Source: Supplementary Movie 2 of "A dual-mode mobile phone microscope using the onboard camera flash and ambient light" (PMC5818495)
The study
The authors build a 3D-printed clip holding a second phone camera lens, which turns an iPhone 6s into a microscope lit by its own flash (brightfield) or by ambient light (darkfield), and test it on several kinds of sample.

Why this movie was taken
It is part of a test of whether live cattle sperm quality can be assessed on the phone. Unlabelled sperm between a slide and coverslip were filmed in brightfield with the flash, in video mode at 3x digital zoom, for 21 s (the raw recording is Supplementary Movie 1). This is a processed version, one panel: sperm images from successive frames are superimposed, so marks accumulate. Hue encodes time, not a stain; the first frame is red. Small elliptical spots are sperm heads; the paper does not identify other objects in the field. No clock or scale bar is printed; the 120 frames are assumed, not stated, to span the whole 21 s.

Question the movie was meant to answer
How does each sperm in the field move over the recording, and do the sperm differ in how they move?

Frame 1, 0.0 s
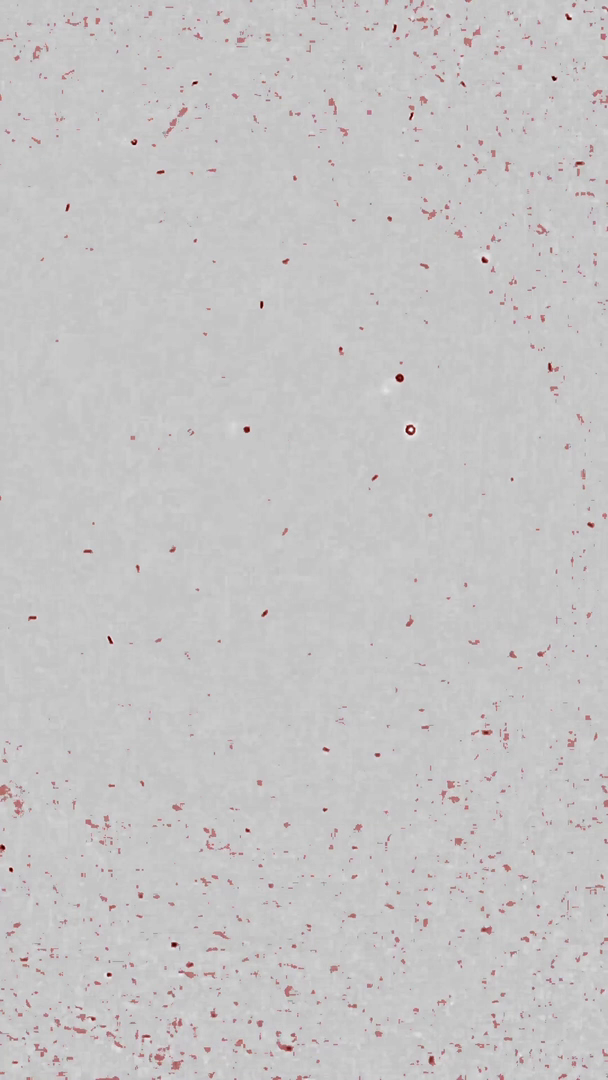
Bull sperm are single cells built to carry DNA. Each has a flat, paddle-shaped head packed with condensed chromatin and capped by the acrosome, a midpiece wrapped in mitochondria, and a long flagellum. Dynein motors burn ATP to slide the flagellum's microtubule doublets, and regulated sliding bends the tail into waves that push the cell forward. At this scale viscosity dominates, so a sperm that stops beating stops almost at once and is then moved only by drift or Brownian motion. Accumulating each head's positions will therefore test motor function cell by cell: a progressive swimmer should leave a long path, an asymmetric beater a curved one, and an immotile cell a compact mark.

At this first time point no path exists yet, so live and dead cells cannot be told apart. Small elongated heads lie scattered and well separated, pointing in many directions, which gives no sign of shared alignment. Some are crisp and dark, others faint, probably because they sit at different depths or present their flat face rather than their edge. The tails are not resolved. The rounder, ring-like bodies are unidentified, and many faint specks toward the margins are probably thresholded background, so neither should be counted as sperm.

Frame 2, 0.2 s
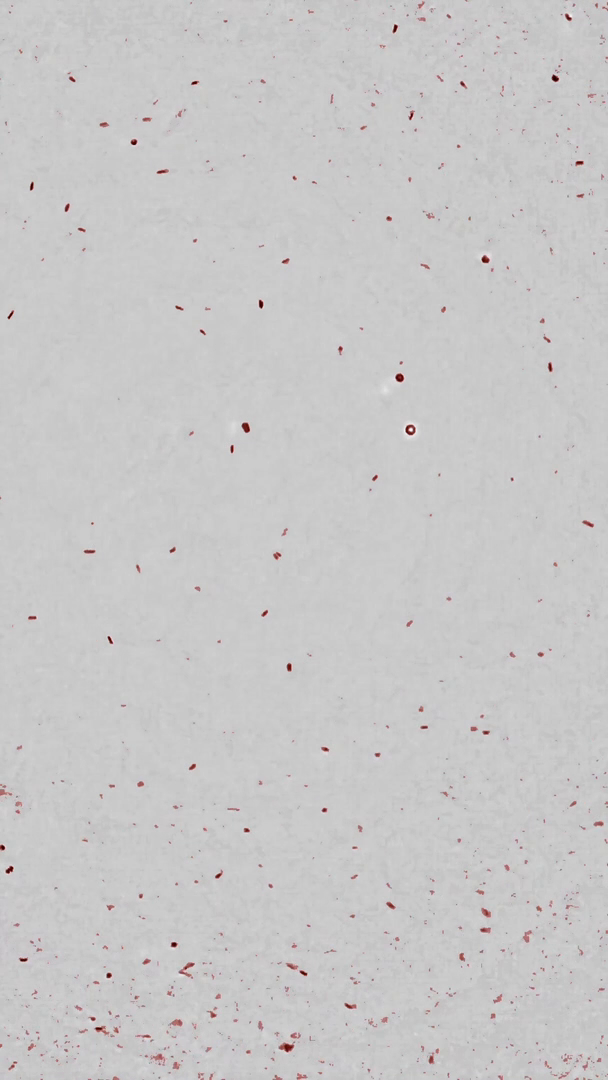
Some sperm have probably begun to leave displaced marks, but 0.2 s is too short to rank the cells by motility. Low among the heads, a dark elongated head now lies end to end with a fainter mark that was there before, about one head length away along their shared long axis. That spacing would fit a flagellum pushing its cell forward for a beat or two, though two neighbouring cells could look the same.

Many other heads keep their places. In an accumulating record this doesn't show that they are immotile, because a swimmer's first mark would remain too. Several crisp heads also appear with no earlier mark beside them; they may have swum or tilted into focus, or been missed in the first frame. The hue is still too uniform to order the marks in time.

Most marginal flecks have disappeared, which supports background rather than cells. It also means that not every early mark is retained. Most ring-like bodies stay put, but one left of centre in the upper half has already shifted by about half a head length, so not all of them are fixed to the glass.

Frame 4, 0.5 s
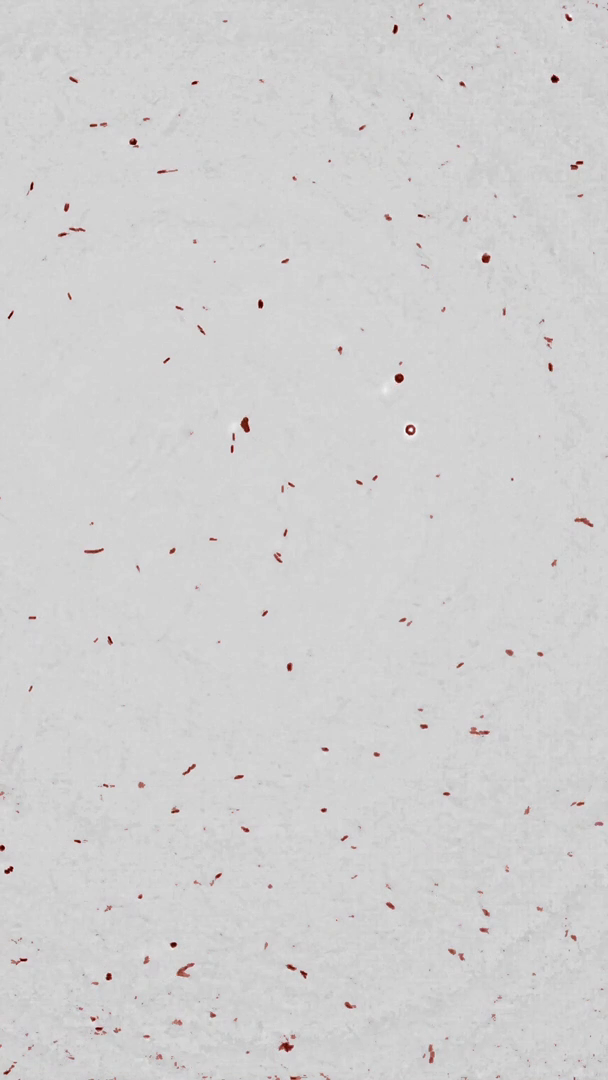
Some sperm are now clearly driving themselves forward while others hold their positions. Several heads have extended into short paths roughly along their long axes. One left of centre gains about a head length over two steps and bends slightly; another, farther down, leaves a staggered diagonal trail, as does one near the right margin. These paths point in different directions while many heads and the ring-like bodies stay compact, so flagellar beating explains them better than fluid drift. The bend probably reflects an asymmetric beat, and the stagger may be the head swinging side to side as the tail beats, though sampling is too sparse to show that. The compact cells could be immotile, stuck to the glass or slow.

The end-to-end pair I took for a possible swimmer has not lengthened, so two neighbouring cells now looks likelier. The marginal specks surged and then largely vanished, which again suggests background.

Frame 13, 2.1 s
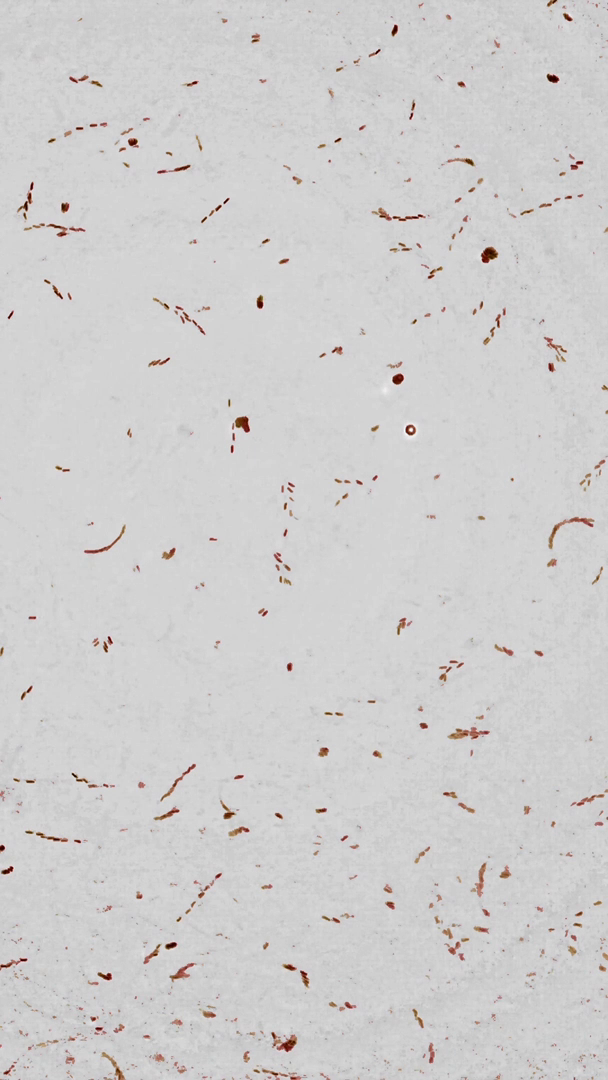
The population is now sorting by path: many flagella drive their cells along persistent courses, while other sperm gain almost no ground. Some swimmers lay down nearly straight chains of separated heads. One in the upper field advances about four head lengths toward the lower left. The bent path left of centre has become a smooth, unbroken arc, and the path near the right margin also curves strongly, so both cells have kept turning, as an asymmetric beat would make them do.

Gaps in the straight chains need not mean faster cells. In the unprocessed recording (Supplementary Movie 1), most straight swimmers' heads darken only in brief flashes, while heads on these arcs stay dark for long stretches. That fits paddle-shaped heads rolling about their long axis on straight paths and holding one orientation on curved ones. In bull sperm, rolling lets an asymmetric beat still give straight progress, and non-rolling cells circle [PMC8387022].

Chains run in many directions, which supports independent propulsion. Most compact marks instead edge the same way, leftward, by about a fifth of a head length per second. A weak shared flow probably carries them, with individual jostling on top.

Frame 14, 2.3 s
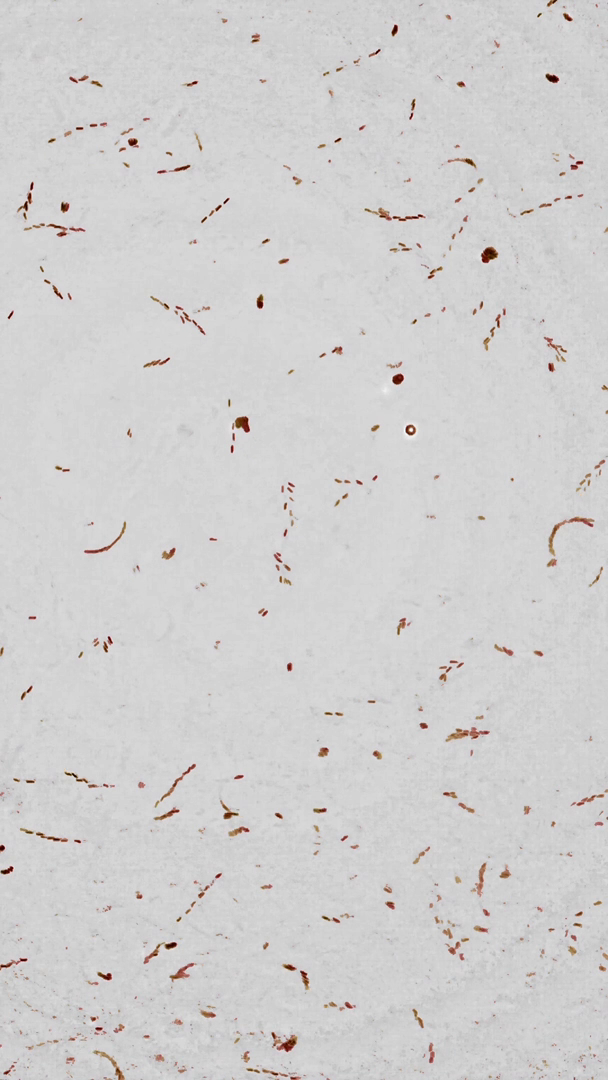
Flagella continue to drive individual cells along their earlier courses, with clearly unequal output. Newer hues at the path ends now give direction. The left-hand sperm with the short stepped trail travels toward the upper left. Its latest mark lies about two head lengths ahead and is rotated more steeply, so its beat has redirected it. Another, farther toward the middle, adds only about half a head length, so its marks overlap; a weaker or more side-to-side beat could explain the smaller net advance.

The strongly curved swimmer near the right margin keeps turning and reaches a mark already there. It may be meeting another sperm, but contact isn't resolvable. A new isolated head lines up with a short trail in the upper middle, probably the same swimmer after missed detections.

The straight upper chain noted earlier gains nothing, so its sperm may have slowed, left focus or gone undetected. The large bodies scarcely change over this interval.

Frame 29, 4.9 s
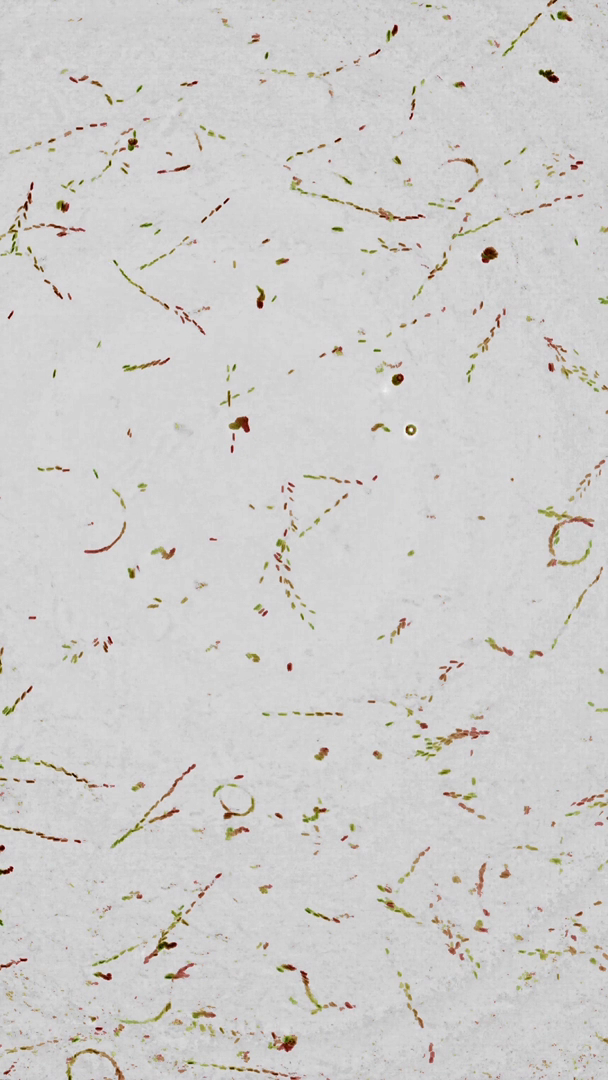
Flagella are now separating the sperm by steering as well as by thrust. A cell in the lower field, left of centre, has swept from a short hook into a nearly closed ring about four head lengths across. The curved swimmer near the right margin has almost closed its own loop, passing the mark it reached earlier, so any contact there did not stop it. The ring swimmer's path grows at least as fast as the straight, evenly spaced chain above and to its right, at about three head lengths per second. Its motor is therefore not weak; a steady bias in the beat, with little rolling to average it out, probably wastes the motion on turning.

These two cells and the arc left of centre turn counterclockwise in this view, but a sperm in the upper right field bends clockwise, so handedness already differs. In mouse sperm that do not roll, the direction of circling follows which face of the head is held toward the observer [PMC4354980].

The upper chain that seemed to pause has new marks farther along its line, so missed detection, focus loss or a rolling head between flashes fits better than stalling. Some cells still only thicken into irregular clusters, perhaps tethered while beating.

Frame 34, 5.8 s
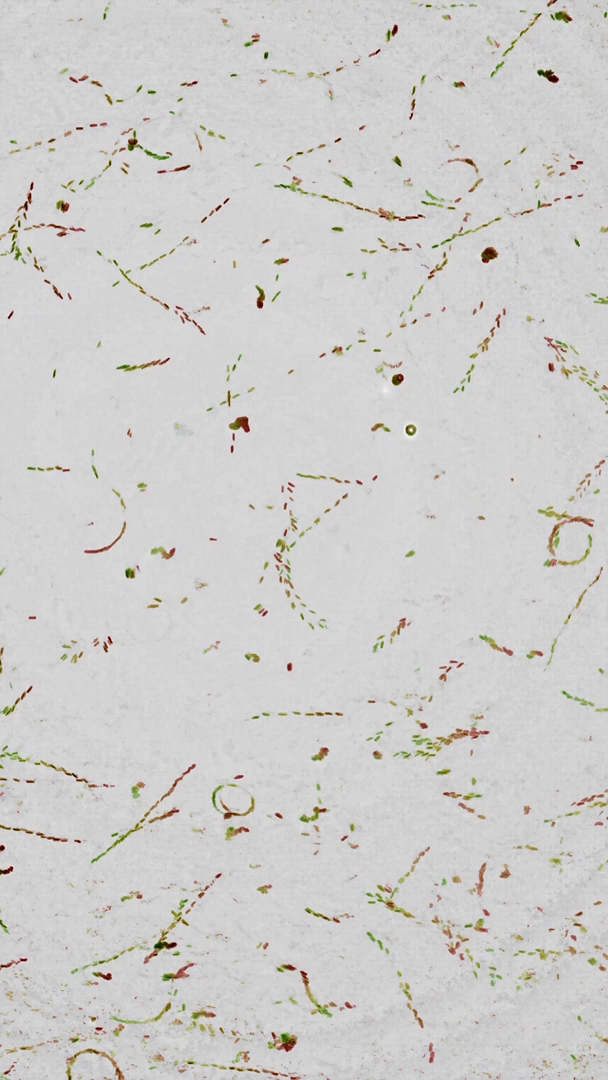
Flagella keep the progressive cells on course. Several straight swimmers each add about two or three head lengths in line with their older marks, including the diagonal runner to the left of the ring swimmer and the long upper paths. Either these cells' beats stay nearly balanced, or the cells roll often enough to average out a bias. The broken, beaded trails that many of them leave favour rolling, while the ring swimmer's smoother line suggests that it keeps one face toward the glass and lets its bias act. It has come down the left of its loop, passing just outside its starting hook. Its net turning is therefore steady, but its circle isn't perfectly fixed, perhaps because its beat or its contact with the glass varies.

The arc-maker left of centre may be straightening: its newest mark points almost straight up instead of curling farther left. If it is the same cell, its turn can relax within seconds, through a change of beat or through rolling.

A new swimmer extends inward from the lower right edge, and a fresh curved trail starts beside a compact cluster at upper left. That cell may have broken free, passed by or come into focus. Other compact clusters scarcely spread, consistent with immotile or tethered sperm.

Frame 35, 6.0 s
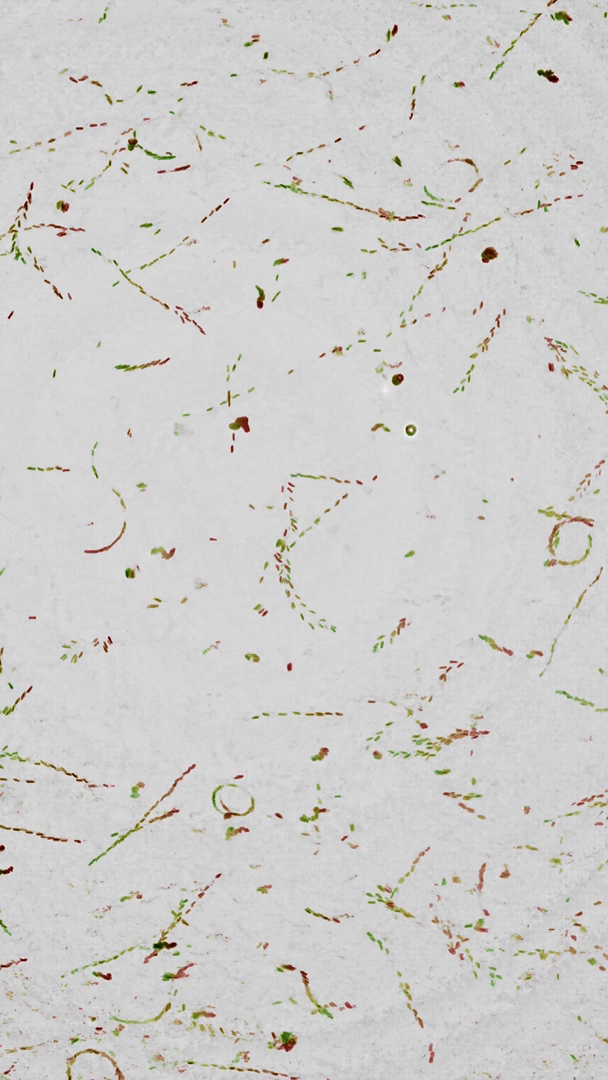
The flagella mostly repeat the same stroke pattern over this short step. The long upper swimmer's new mark lies a little over one head length past its last, while the left-hand cell on the short stepped trail gains only a fraction of one. Such spacings are a poor speedometer, because a rolling head may be caught on one sample and missed on the next. A sperm crossing above the blob-like cluster leaves its newest mark roughly three head lengths beyond the last, wider than its earlier spacing. A missed flash explains that as well as a change of pace.

The arc-maker left of centre now leans slightly back to the right after bending left and then upward. If this is one cell, I would revise "straightening" to a weak reversal of its turn. Its turning bias is therefore not fixed, perhaps because the cell rolled or shifted against the glass, or because calcium-regulated bending changed. One mark can't decide between these.

The compact clusters and large bodies gain almost nothing, so whatever slow flow moves them isn't carrying the swimmers.

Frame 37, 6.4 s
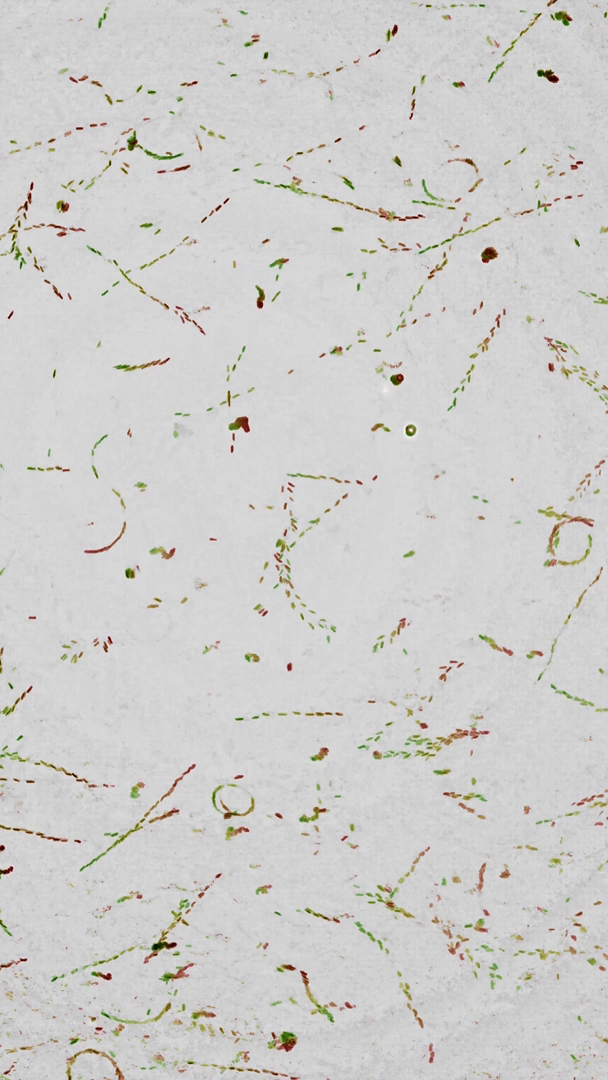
The flagellum of the arc-maker left of centre now acts with the opposite bias: another curved step carries the cell up and to the right, completing an S-shaped path if this is one sperm. That strengthens the case for a reversed turn over a single wobbling mark. Between its two smooth arcs the cell left only separated marks, as the straight swimmers do, so it probably rolled and settled on its other face. That would reverse its handedness in this view without changing the beat. In bull sperm, infrequent rolling switches circling between clockwise and counterclockwise [PMC8387022]. A calcium-driven change in bend is possible but not needed; in mouse sperm, such abrupt switches were unaffected by blocking calcium-mediated responses [PMC4354980].

A swimmer near the lower left also bends clockwise, as the one at upper right has done, so one shared handedness does not hold across the field.

Straight swimmers keep their headings: the horizontal runner in the lower middle and the steep one at right centre each gain about two head lengths. The sperm crossing above the blob-like cluster advances only about one, so a missed detection now explains its wide gap better than sustained acceleration. Compact cells still hold their ground.

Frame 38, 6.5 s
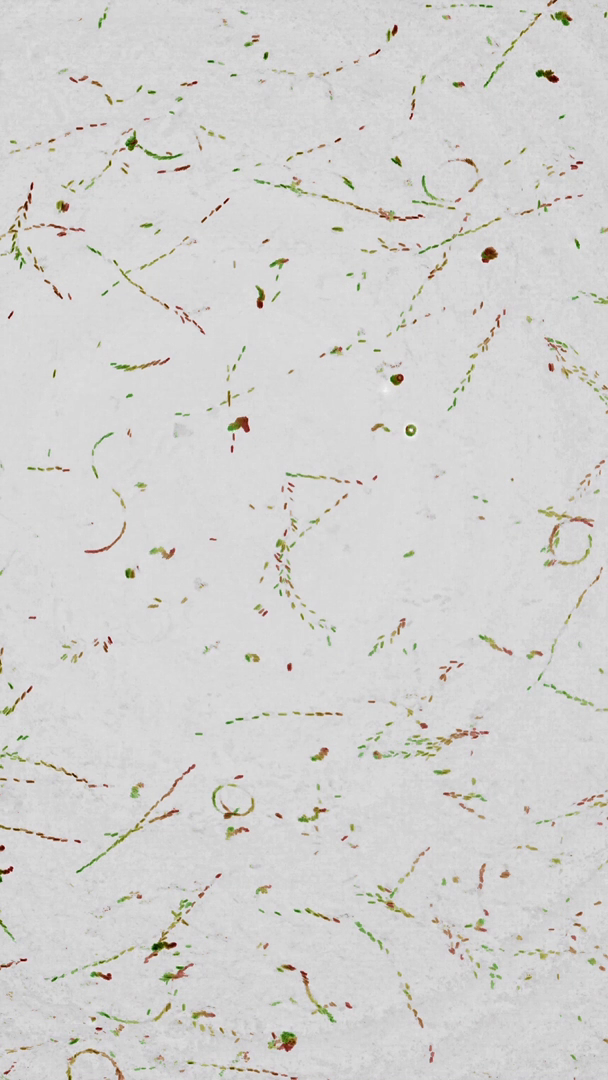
Flagella again carry the progressive cells on by about one step, and one apparent sprint resolves into two cells. The sperm left of the Y-shaped crossing of paths in the lower field lays down overlapping marks and has just left another close to its trail. The separate marks farther ahead lengthen their line in the same step, so they belong to a different, faster swimmer. The slow cell has not sped up: it advances by less than one head length per second, perhaps because its beat is weak or largely side to side.

The ring swimmer has begun a second lap, moving up across its old hook with the same turn. The arc-maker keeps bending right, supporting a sustained change in bias. In the crowded leftward stream, a leading head now points more steeply downward, probably a turn just starting.

The isolated head ahead of the horizontal runner is too far away to be that runner's next step. Compact cells barely change.

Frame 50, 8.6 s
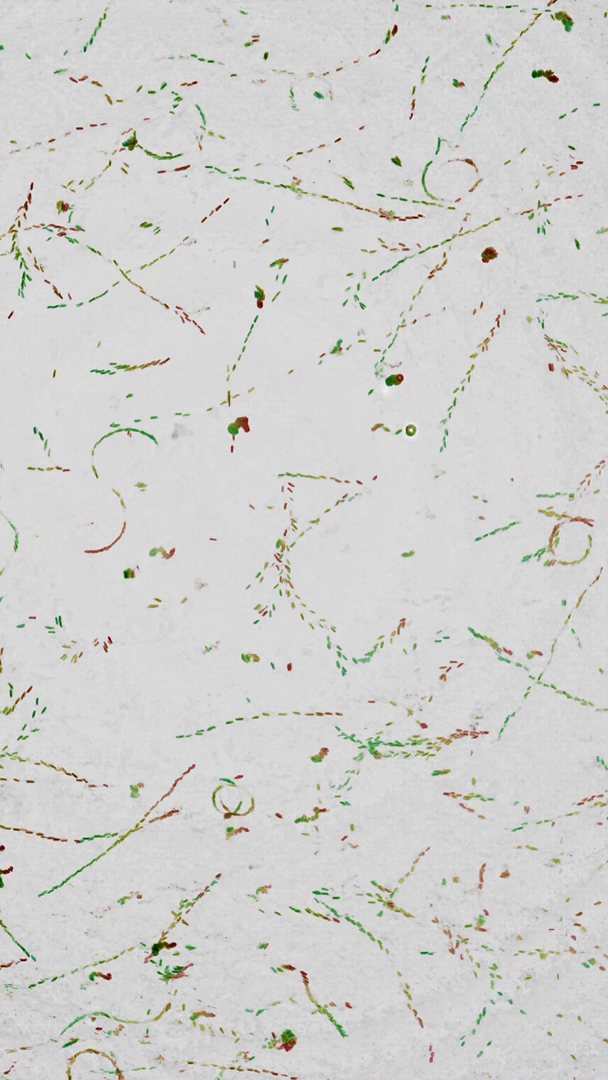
Flagellar output has now stayed steady for seconds in many cells: straight runners gain about four to seven head lengths, roughly two or three per second. Turning is less stable. The arc-maker left of centre has held its clockwise turn, curving over its top and starting down the far side. Its new arc is about as tight as its first, with a radius near four head lengths, but opposite in hand. Bull sperm that roll infrequently show just this: the circle's direction flips and its centre jumps while its curvature stays much the same [PMC8387022].

Two other cells are also changing. The clockwise swimmer at upper right has come round much of its loop, then left it along a nearly straight path instead of closing it. The lower-left swimmer that bent clockwise now curves counterclockwise over the top of its path.

The horizontal runner curves gently counterclockwise, reaching and passing the isolated head's position. Below the leftward stream, new marks lead down and left, supporting the turn I suspected, though several cells mix there.

The ring swimmer's second lap shows only on its lower inside and slightly above its old top, so its circle is shifting and detection is patchy. Compact clusters gain little ground, still creeping mainly leftward.

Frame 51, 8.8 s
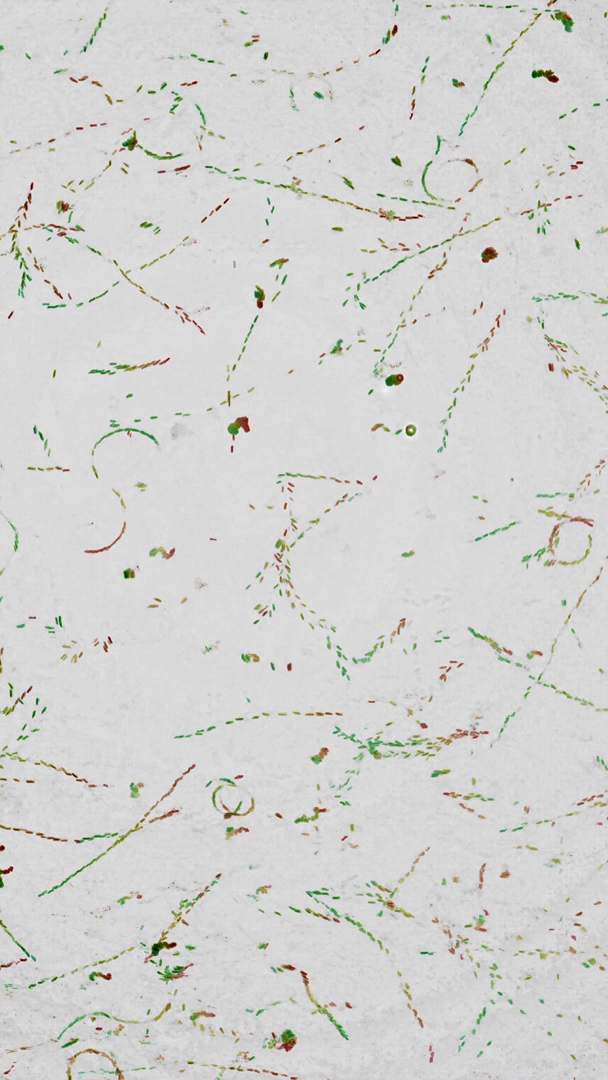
The ring swimmer's flagellum is still turning it counterclockwise, but its circle is moving. The newest mark lies to the upper left, about a head length outside the first loop, and is tilted for a descent. With the earlier marks inside the lower loop and just above its top, this fits one second lap whose centre has shifted up and left. It weakens the idea that those marks came from different cells. The beat bias probably persists while small changes in curvature, or contact with the glass, move the centre; a cell tethered at one fixed point would retrace its circle.

Several straight swimmers, including the steep runner at right centre, add about one step. The diagonal runner left of the ring gains almost nothing, but one interval cannot separate slowing from a missed detection. In the lower middle, two paths now meet in a V. Two sperm may be crossing, but contact isn't visible. Compact clusters remain in place.

